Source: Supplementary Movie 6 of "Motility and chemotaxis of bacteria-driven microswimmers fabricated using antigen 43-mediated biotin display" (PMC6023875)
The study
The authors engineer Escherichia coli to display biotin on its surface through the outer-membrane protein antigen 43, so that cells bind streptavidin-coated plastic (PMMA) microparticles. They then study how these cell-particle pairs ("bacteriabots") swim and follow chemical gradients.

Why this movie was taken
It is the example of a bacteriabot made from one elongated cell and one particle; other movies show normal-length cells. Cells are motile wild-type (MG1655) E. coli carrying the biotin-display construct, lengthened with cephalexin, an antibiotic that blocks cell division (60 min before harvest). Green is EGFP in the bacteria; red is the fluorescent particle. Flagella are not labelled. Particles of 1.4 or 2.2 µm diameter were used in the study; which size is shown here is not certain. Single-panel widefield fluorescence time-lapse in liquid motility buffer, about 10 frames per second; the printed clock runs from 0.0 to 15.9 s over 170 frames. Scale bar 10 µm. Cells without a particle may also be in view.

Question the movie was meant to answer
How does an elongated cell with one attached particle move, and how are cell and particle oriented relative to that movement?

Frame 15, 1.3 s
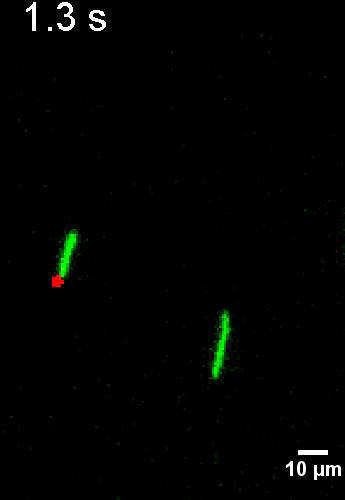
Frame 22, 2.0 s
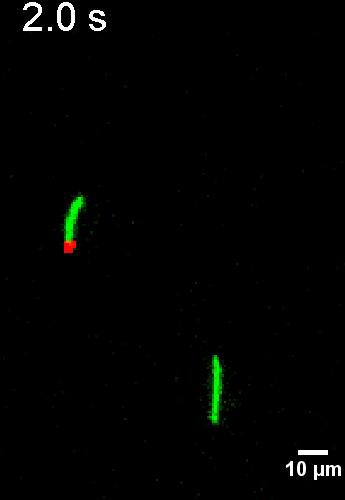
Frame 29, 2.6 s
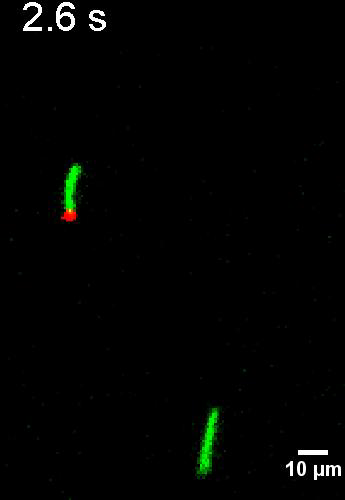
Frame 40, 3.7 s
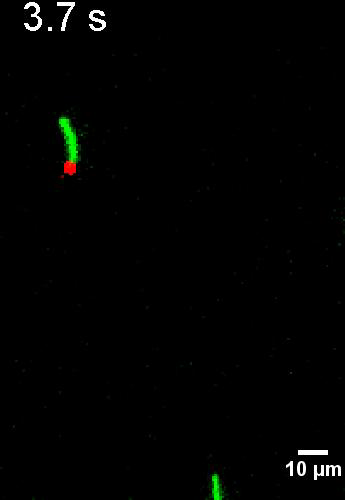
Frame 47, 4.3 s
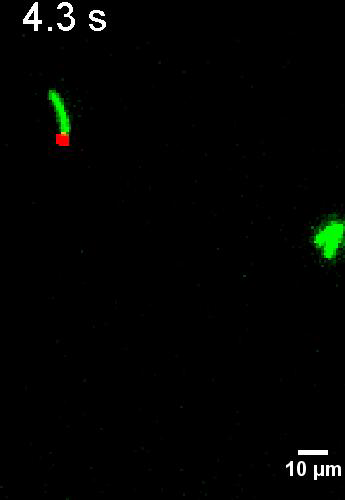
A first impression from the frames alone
Turns in all three runs share one handedness, whichever pole leads. Seen: read from the contact sheets, the particle-to-free-pole axis rotates counterclockwise in the image during the first free-pole-first run (roughly 70 to 105 degrees), the particle-first run (roughly 90 to beyond 160) and the last free-pole-first run (roughly 213 to 257). The pause at 5.0 s and the second reversal add the same sign. The first reversal is the only clear step back (roughly 110 to 92). The unloaded filament (about 243 to 280, with one brief step back) and the V's path (about 240 to 270) bend the same way. My notes treated each turn separately. Known: E. coli near a solid wall circle with fixed handedness, because body and flagellar bundle counter-rotate against the wall. Inference: the swimmers probably run along the same surface, which would also explain why the loaded cell stays near focus for 16 s. If the reversal came from motors driving the same bundle backward, the path handedness should flip. Retained handedness instead favours a normal counterclockwise bundle re-formed at the opposite pole, so path curvature could report reversal mechanism without labelled flagella. The turning is uneven, and three swimmers are few.

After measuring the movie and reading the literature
A loaded bacterium bends leftward both directions
One elongated bacterium carrying a bead turned on average to its left in all 3 of its runs, whether it pulled or pushed the bead, but with one cell, an uneven track and no known distance to the glass, the cause remains untested.

The tests that would decide this claim could not be run: focal height is not given in the passages read, flagella are unlabelled, and no other movie shows an elongated loaded cell.

What is seen concerns one cell. In run 1 the bare pole leads, in run 2 the bead leads, and in run 3 the bare pole leads again. In 3 of 3 runs its axis rotates counterclockwise in the image, at about 8, 12 and 17 degrees per second, and bead-to-body angle and path heading agree. Eleven of twelve ten-frame steps are counterclockwise, with sign-flip p of 0.005 if steps were independent. Net turns exceed the rotational diffusion estimated for a 14 um rod.

Much also speaks against a steady bias. The first 1.2 s turn clockwise, just before the finding's chosen start. One of two reversals turns clockwise, and the pause depends on which angle is used. About half of run 2's turn falls in 1.5 s, when the cell slows from about 23 to 12 um/s, perhaps a partial loosening of the bundle (inference). Each run alone lies within two standard deviations of a random walk with its own step size. Only 2 of 3 swimmers share the sign: the unloaded filament weakly, the V-shaped body not. Body brightness and projected length change near the reversals, so constant contact with a plane is not shown.

The likely biology is ordinary. Bacteria circle near glass because body and flagella roll in opposite senses against it. Reversing the motors reverses the circle; moving the bundle to the other pole does not. This already serves to read motor direction in Helicobacter (PMC7834020). Reversals of elongated E. coli are already attributed to bundles forming at the alternate pole (PMC5435708), and re-bundling without motor switching has been seen with flagella imaged (PMC7326100). Wall, motor sense and bundle position are all untested here.

The other movies do not rescue the claim. The single normal-length bot curves counterclockwise and then runs nearly straight, its two free neighbours split in sign, and two multi-cell bots turn net clockwise. The source paper plots this very path in Fig. 3F and reports pulling, pushing and stop-and-reverse, without discussing turning sense.

I conclude that the one-sided mean turning of this one cell is a real measurement, that its cause is undecided, and that chance is about as likely as wall circling. Many bots at known top and bottom walls, with labelled flagella, would decide it.

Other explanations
1. Chance run of same-sign turns in one track, partly from brief unbundling (about 0.42). For: 3 runs of one individual; each net under 2 SD of the observed-step random walk; half of run 2's turn in one slowdown; clockwise stretch in run 1; 1 of 2 reversals opposite; V path not curved. Against: 11 of 12 steps CCW; 96% CCW frames in run 2 without the slowdown.
2. Shear or slow background flow (about 0.08). For: swimmers heading down the image (about 21-27 um/s) are faster than the one heading up (about 15), though the paper also reports faster pushing than pulling. Against: V path does not turn. Untested: no immobile in-focus marker.
3. Motor reversal with the same bundle pulling (about 0.05). For: reversals without a U-turn. Against: near a wall the sign should flip and does not; literature attributes elongated-cell reversals to pole switching. If no wall acts, this track does not test it.
4. Intrinsic bend or off-axis particle (about 0.05). For: both are visible. Against: bend sign alternates nearly every frame and averages near zero, so rolling should average it out.

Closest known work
NEAREST: PMC7834020 (H. pylori, opened): near glass, pushers trace clockwise and motor-reversed pullers counterclockwise circles, and track handedness is used to read motor direction. Same: the proposed readout. Differs: polar flagella, true motor reversal, no cargo, 116 cells, known viewing side.
PMC5435708 (elongated E. coli, opened): stop/reverse of cephalexin-lengthened cells attributed to the bundle forming at the alternate pole. Same: the proposed mechanism. Differs: no particle; at least 150 um from walls; no signed curvature in the passages read.
LEFT AS NEW: only that 1 loaded E. coli kept its mean turning sense across 2 reversals (3 runs).
PMC7326100 (opened): E. coli lacking cheY reverse by re-bundling at the other pole without motor switching, flagella seen. Differs: swarmers and jammed cells, no particle.
PMC7522084 (opened): E. coli with right-handed filaments swims forward and backward by motor switching; shows the alternative exists in a flagellin variant.
PMC4438609 (not opened; abstract): wall slip can change circling sense.
PMC5604384 (not opened; abstract): 3D model of multi-cell bead swimmers.

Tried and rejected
Counting the V as a third same-handed swimmer: no consistent path curvature. Counting both reversals and the pause as support: one reversal opposite, pause mixed. Using other movies as replicates: multi-cell bots erratic and net clockwise in two, free cells split in sign. Movie 1 particle tracking fails at the last frames (NaN), so its turn is read from earlier headings; the free-cell tracker kept only two tracks. Reading roll direction: bend flips near the 10 fps sampling limit, so roll is aliased. A search for an older paper on E. coli swimming either end forward did not return it.

